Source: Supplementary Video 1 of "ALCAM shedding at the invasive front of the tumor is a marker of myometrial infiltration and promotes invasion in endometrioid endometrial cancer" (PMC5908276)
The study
The authors examine ALCAM in patient tumours, uterine aspirates, mice and cultured cells. For culture work they use Hec1A-ETV5, a human endometrial cancer line overexpressing the transcription factor ETV5, used as a model of invasive cells, and transiently transfect it with ALCAM constructs fused to mCherry.

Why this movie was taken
It is one of three matching movies comparing mCherry alone (control), full-length ALCAM, and ALCAM without its cytoplasmic tail (ALCAMcytoless). This one is probably ALCAMcytoless. Aggregates preformed in suspension were deposited at random on glass with fibronectin-coated stripes 200 µm wide. Single bright-field view, x10 air objective, 37°C; no fluorescence is shown, so mCherry is not visible. Followed for 36 h; 40 frames, interval not stated, no scale bar or clock.

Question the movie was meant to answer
How do aggregates of these cells, and the cells in them, behave on the fibronectin stripes over time?

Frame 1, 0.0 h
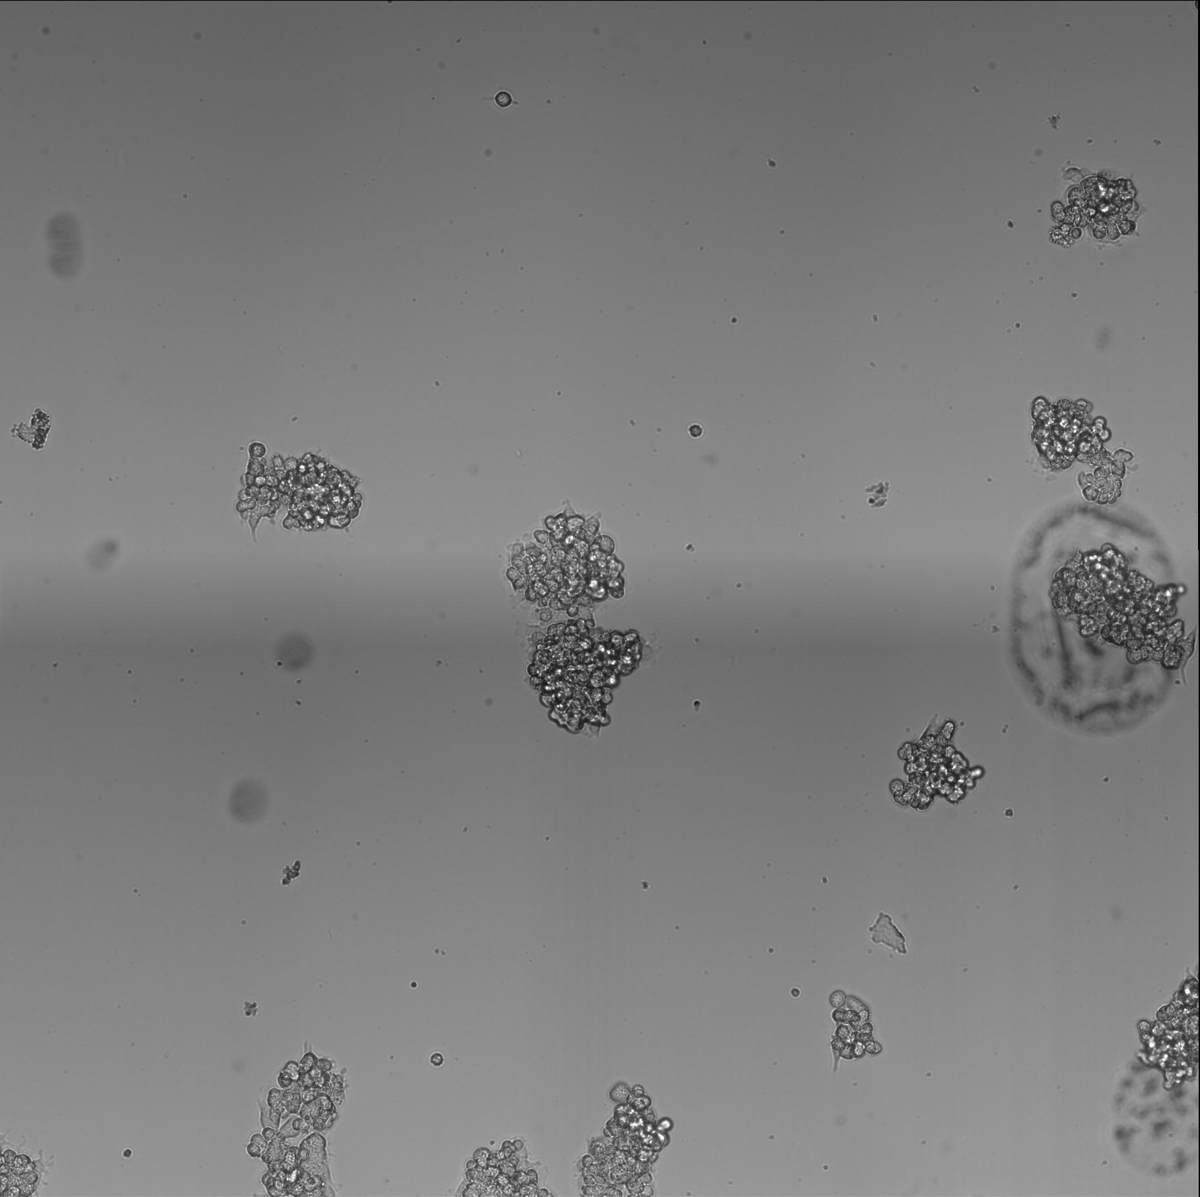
These clusters are human endometrial cancer cells (Hec1A-ETV5), held together by cell-cell adhesion and now being offered fibronectin to grip. Two adhesion systems compete. Cadherins and ALCAM, whose extracellular domains bind ALCAM on neighbouring cells, keep cells together, while integrins bind fibronectin and let actin-driven protrusions pull cells outward. ALCAM's cytoplasmic tail is known to connect to actin through adaptor proteins. If this is the ALCAMcytoless movie, transfected cells carry ALCAM that can still bind its partner but lacks that link, so the test is whether aggregates spread cohesively or shed cells. Bright field does not show which cells are transfected or where the stripes lie.

The system is in early attachment. Most aggregates are still compact mounds of tens of rounded, refractile cells, so cell-cell contacts dominate. Adhesion has already begun, though: short spikes and thin, flat margins fringe several clusters, and the cluster near the lower left contains broad, flattened cells. The different stages probably reflect differences in settling time or in fibronectin beneath each cluster. Two large neighbouring aggregates in the centre almost touch and could merge. One flat, angular cell lies alone near a small cluster; it may have landed singly, so it is not evidence of detachment.

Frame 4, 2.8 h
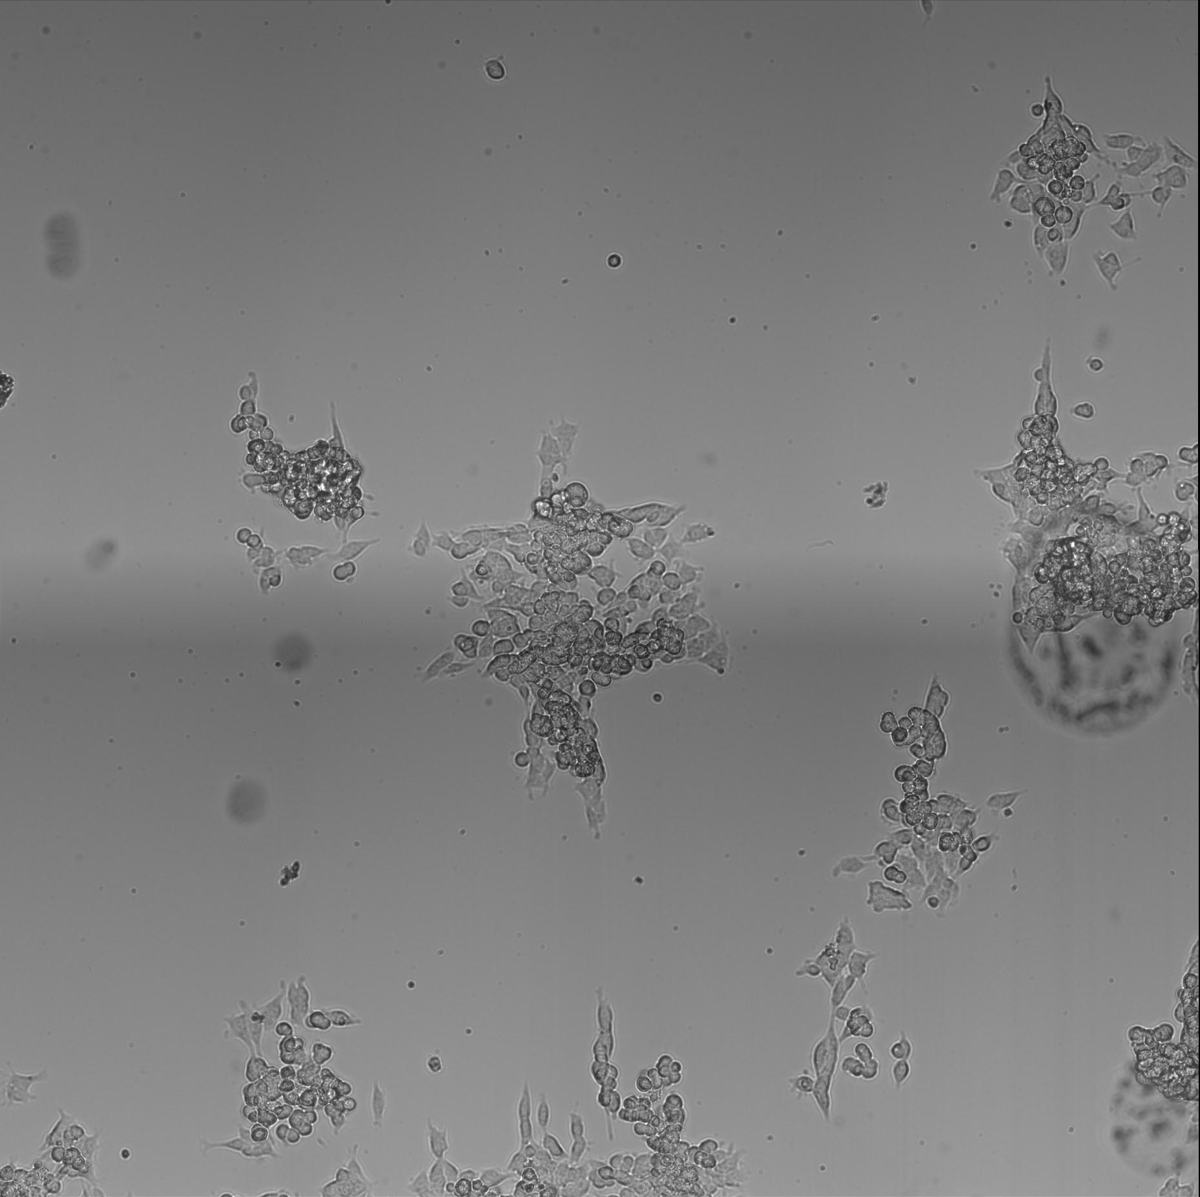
The balance is shifting from cell-cell cohesion toward grip on the substrate, and the aggregates are opening up. Within the first hour the two central aggregates join, and by 2.8 h their rounded cells have loosened into a lower mound fringed by flat, spread cells. This is too fast for growth by division; integrin engagement and actin-driven protrusion probably power it.

Cells leave in two ways. Elongated cells with pointed fronts lead narrow strands of still-rounded neighbours, so some contacts hold under traction. Other cells separate completely: flat single cells now lie beside the upper-right aggregate, and a small group has parted from the left one, whose core remains compact. Detachment is therefore real here, although without a control or the mCherry signal it cannot be attributed to ALCAM lacking its tail.

Several strands run along the same axis, perhaps following a stripe, but the central cluster also spreads sideways. The lone flat cell noted earlier now lies at the edge of the spreading aggregate above it.

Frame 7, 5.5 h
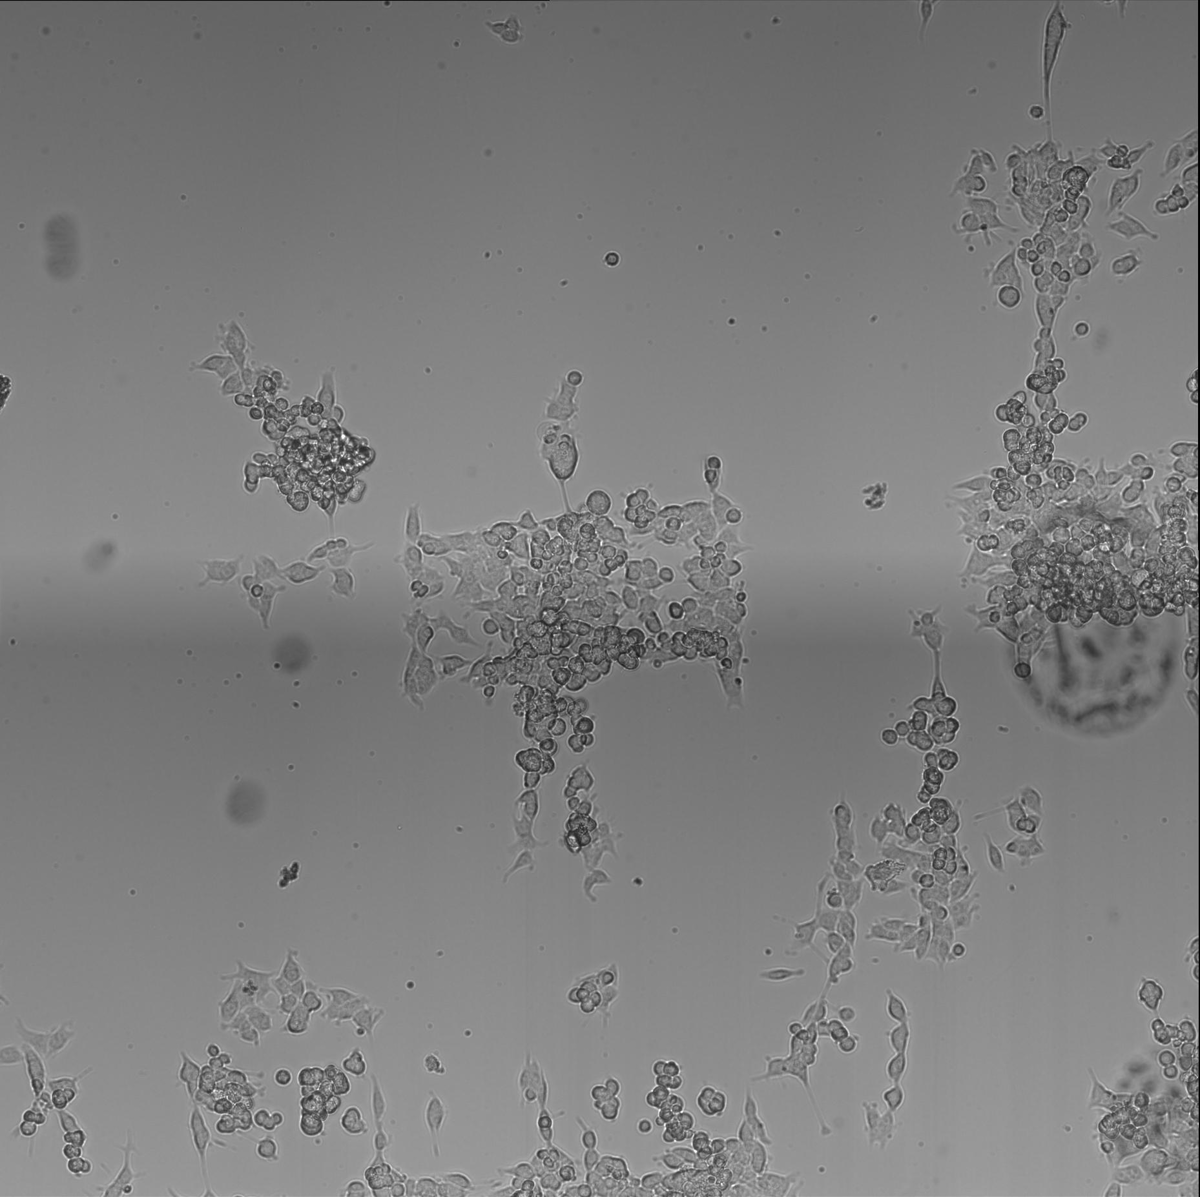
The aggregates keep giving up cell-cell contact for grip on the substrate, and the substrate now seems to limit where they can go. The central aggregate's spread part becomes a block bounded on all four sides. Its flanks nearly stop advancing between about 3.7 and 5.5 h, and several cells elongate along them instead of crossing. Its upper and lower margins straighten too, with flat cells lined up along the upper one. The block is about twice as long as it is tall, and only one pair of edges can be the borders of a stripe. Beyond the upper and lower margins cells advance only as narrow strands of mostly rounded cells, so those margins are the likelier places where integrins lose their ligand. The flanks may instead be lines that capture elongating cells.

Along the strand axis, leader cells pull on rounded followers. Below the right-hand aggregate, one leader advances until only a thin tether joins it to the cells behind, and another stretches far beyond the top-right aggregate. Some links fail: the central aggregate's lower arm splits and one part separates, while the lower-left aggregate breaks into groups. Cohesion is not simply lost, since a chain of cells now bridges the two upper-right aggregates and the left aggregate's core stays compact.

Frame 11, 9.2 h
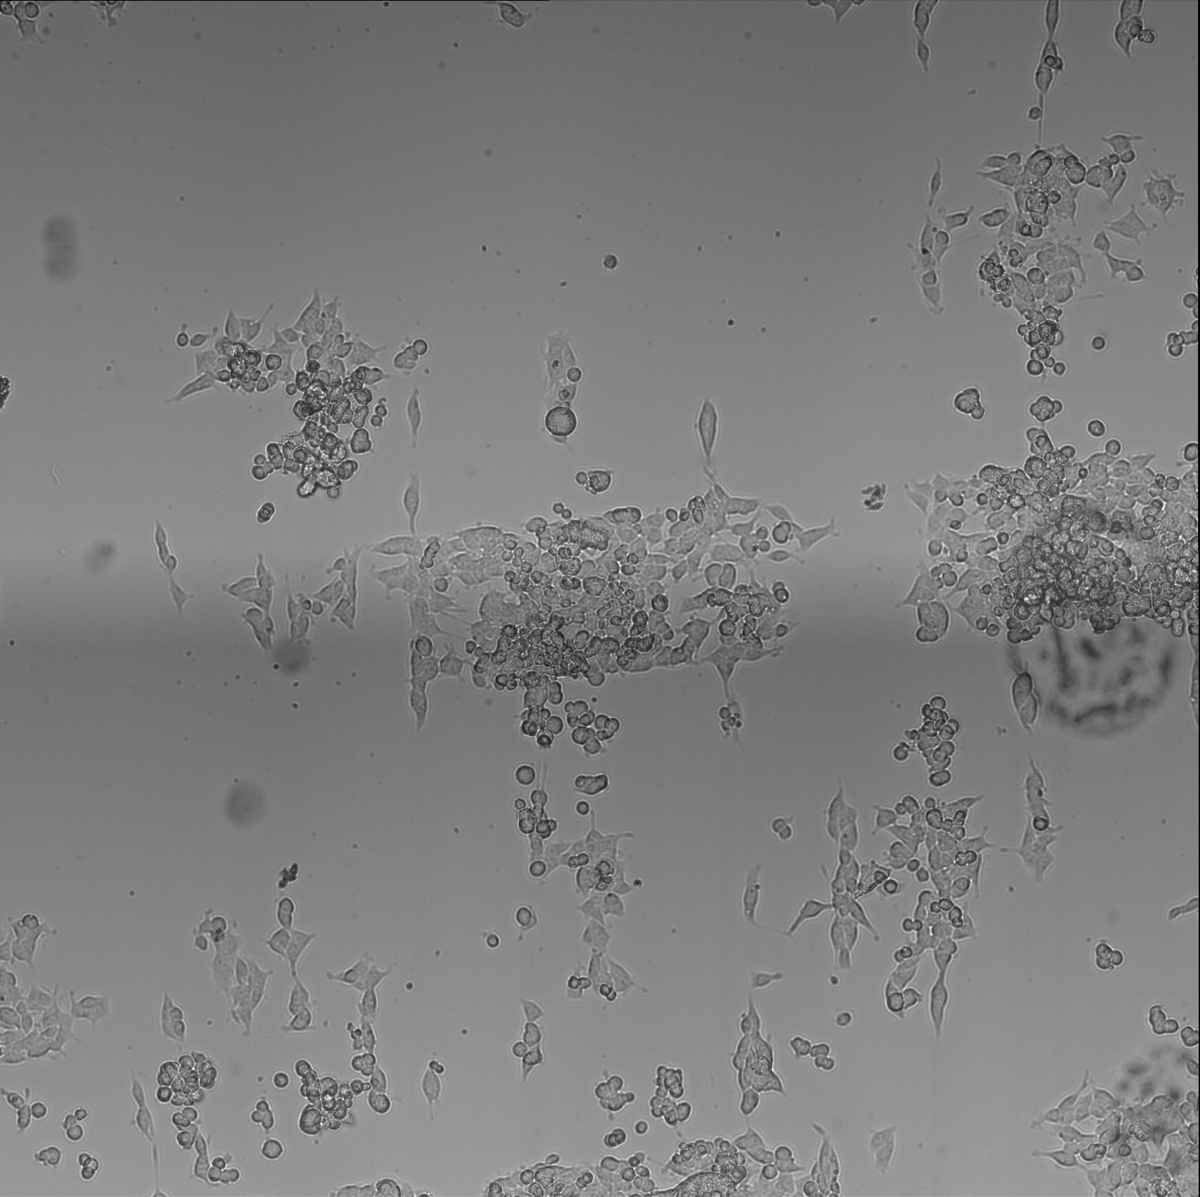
The aggregates continue to break up because spread cells pull while their rounded neighbours stay put, and the links between them give way. The left aggregate's core, compact until now, loses its lower tether by 7.4 h and then loosens into a mound fringed above by flat cells. The central aggregate's lower arm breaks into separate groups, the lowest spreading while rounded cells lag behind. The chain joining the two upper-right aggregates is also interrupted. Below them, the tethered leader breaks away by 7.4 h with a few rounded followers, leaving the rest of its cluster behind. By 9.2 h this small group lies at the large aggregate's margin, so detachment can be followed by rejoining.

The central aggregate's flanks now give way: cells cross the right one from about 6.5 to 7.4 h, and a few cross the left. The block lengthens while its upper and lower margins stay nearly straight, which fits spreading along a stripe that runs the long way. Slender cells still line both former flanks, so something there continues to align cells even though it no longer stops them.

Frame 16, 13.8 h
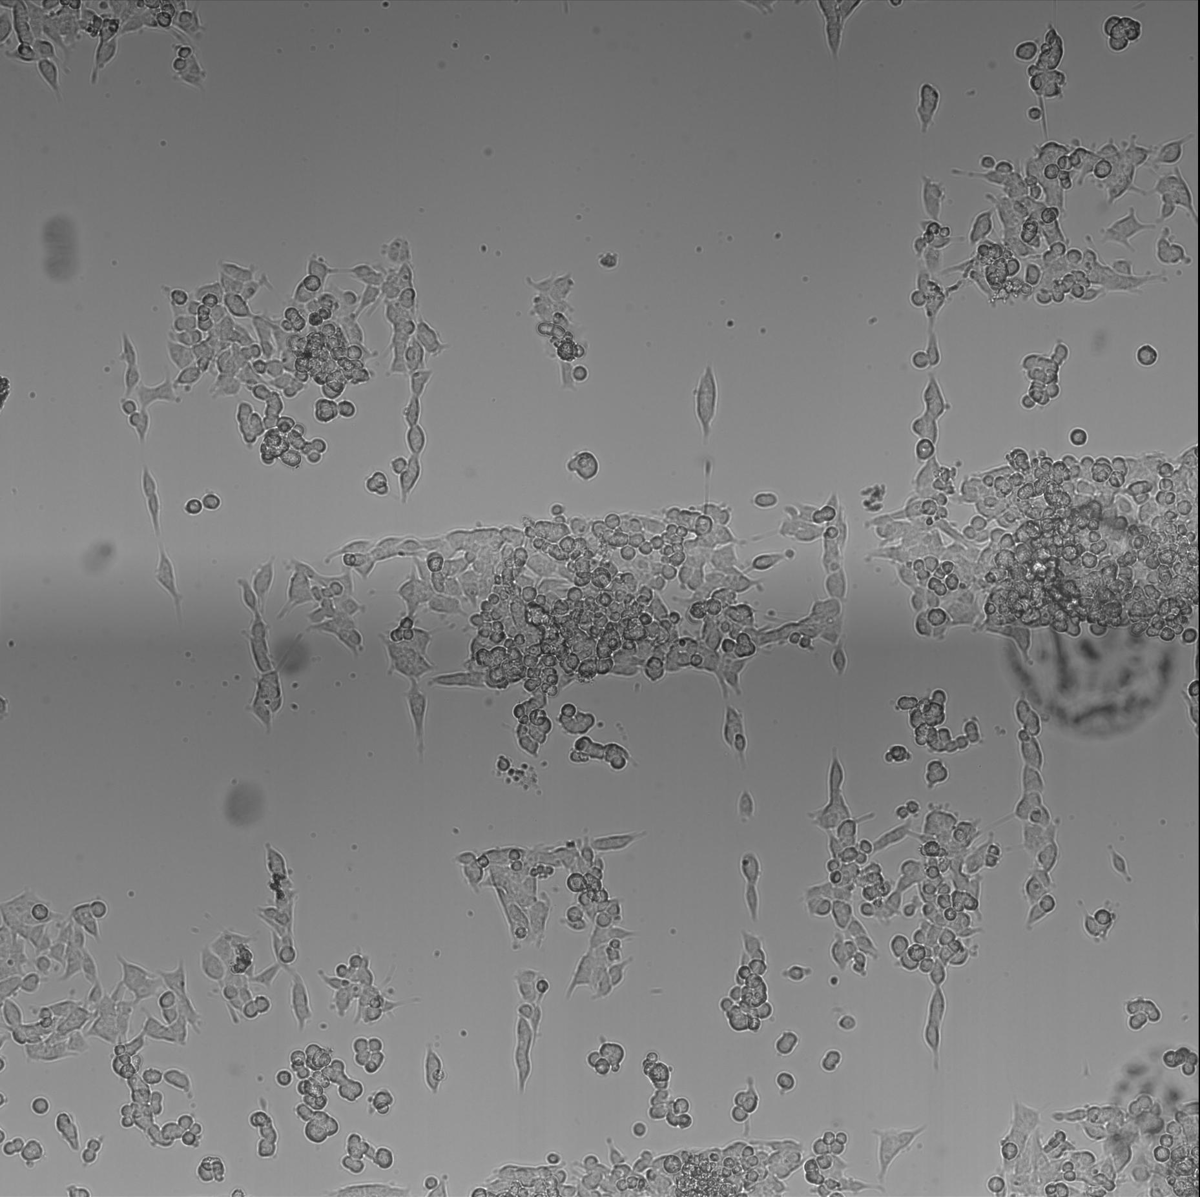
The cells now sort by where they can grip. The central aggregate spreads further at both flanks, becoming a slightly tilted band whose straight upper and lower borders roughly line up with those of the large right-hand aggregate. The fragment below it gains a similarly tilted upper border, and cells elongate along these borders, while clusters between bands stay mostly rounded. The fibronectin stripes therefore probably run along the bands, across the strand axis.

Elongated cells nevertheless form single-file chains across the gaps, notably beside the left and upper-right aggregates, perhaps following scratches or thin protein tracks. Their end-to-end contacts show that some adhesion survives traction. The left aggregate flattens into a looser sheet, though a compact core remains.

Cells are probably also being lost and gained. In the gap below the central aggregate, a solitary rounded cell breaks into lobes by about 12 h and is a scatter of small bodies by 12.9 h, consistent with apoptosis, possibly anoikis from poor anchorage. At the central band's lower border, one rounded cell at 12.0 h is replaced by a touching pair at 12.9 h, which fits division, although the hourly frames do not show the split itself.

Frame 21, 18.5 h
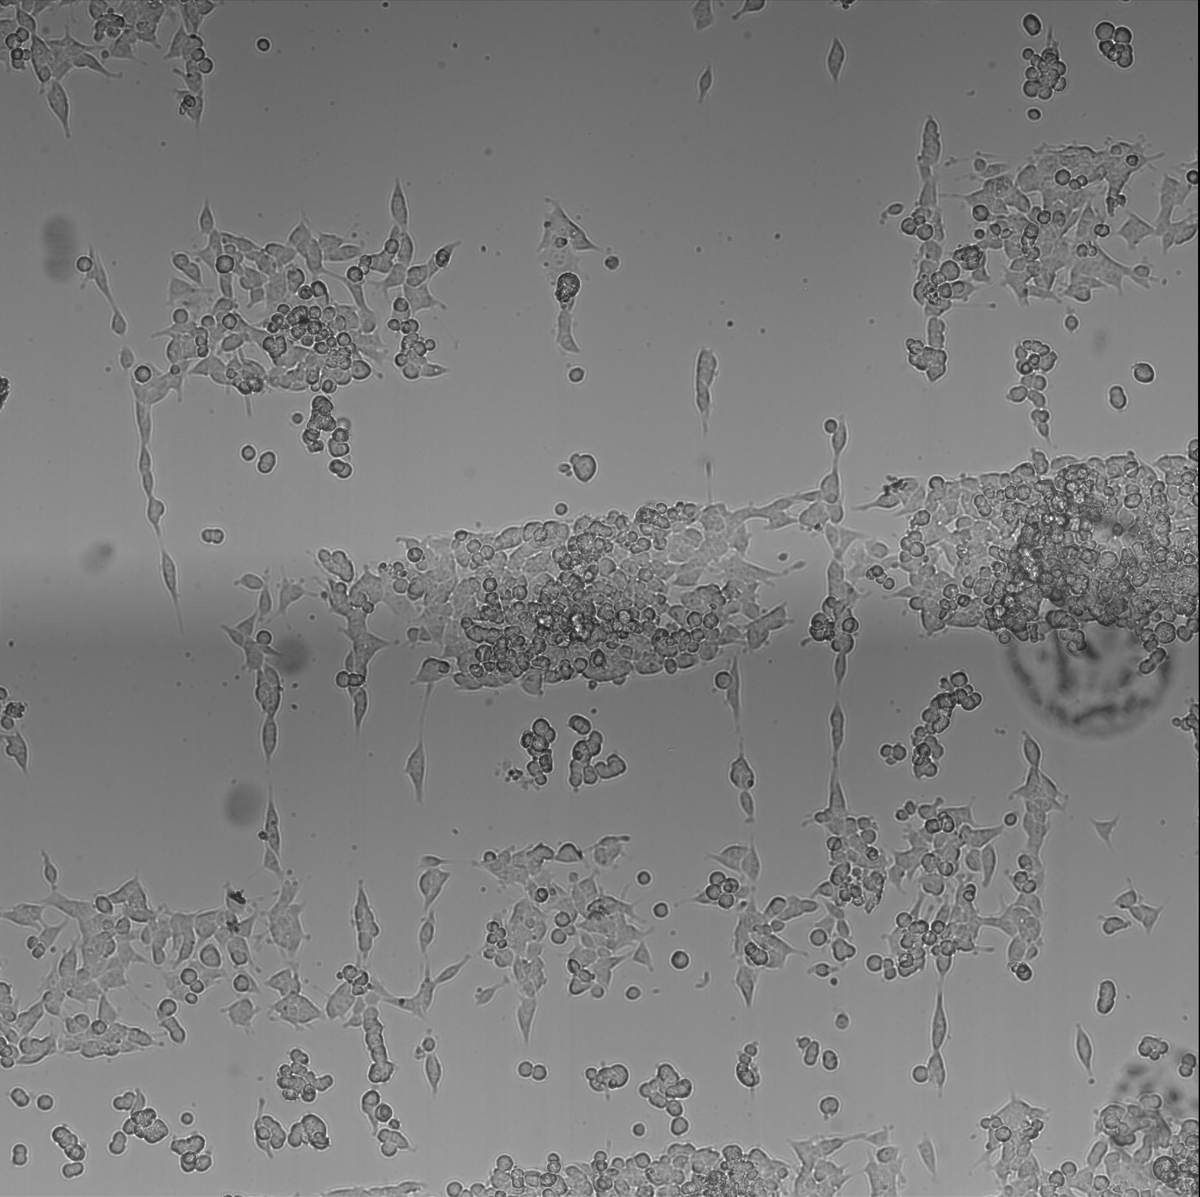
The cells increasingly sort by ligand. The central mound thins and redistributes into a straight-edged band, and the lower-left groups extend into a sheet in register with their neighbours. Clusters in the gaps stay rounded and cohesive. Below the central band, one group loses its strand to the band by about 17.5 h and still does not spread. A rounded cluster to its lower right moves up beside the spread cells and partly flattens, which suggests these cells can spread but lack integrin ligand in the gaps. All this strengthens the reading of the bands as fibronectin stripes.

Single-file chains use recurring, roughly evenly spaced lines at about right angles to the bands, so thin protein tracks left by patterning now seem likelier than scratches. Along one, a leader from the cluster below meets cells descending from the central band, and by 18.5 h they bridge the gap end to end. Other chains fail. The left aggregate's right-hand chain parts by 15.7 h; most of its cells round up and draw back to the left aggregate, while at least one reaches the central band. The upper-right chain loses its link to the large aggregate. Cohesion is therefore dynamic, with contacts breaking and re-forming.

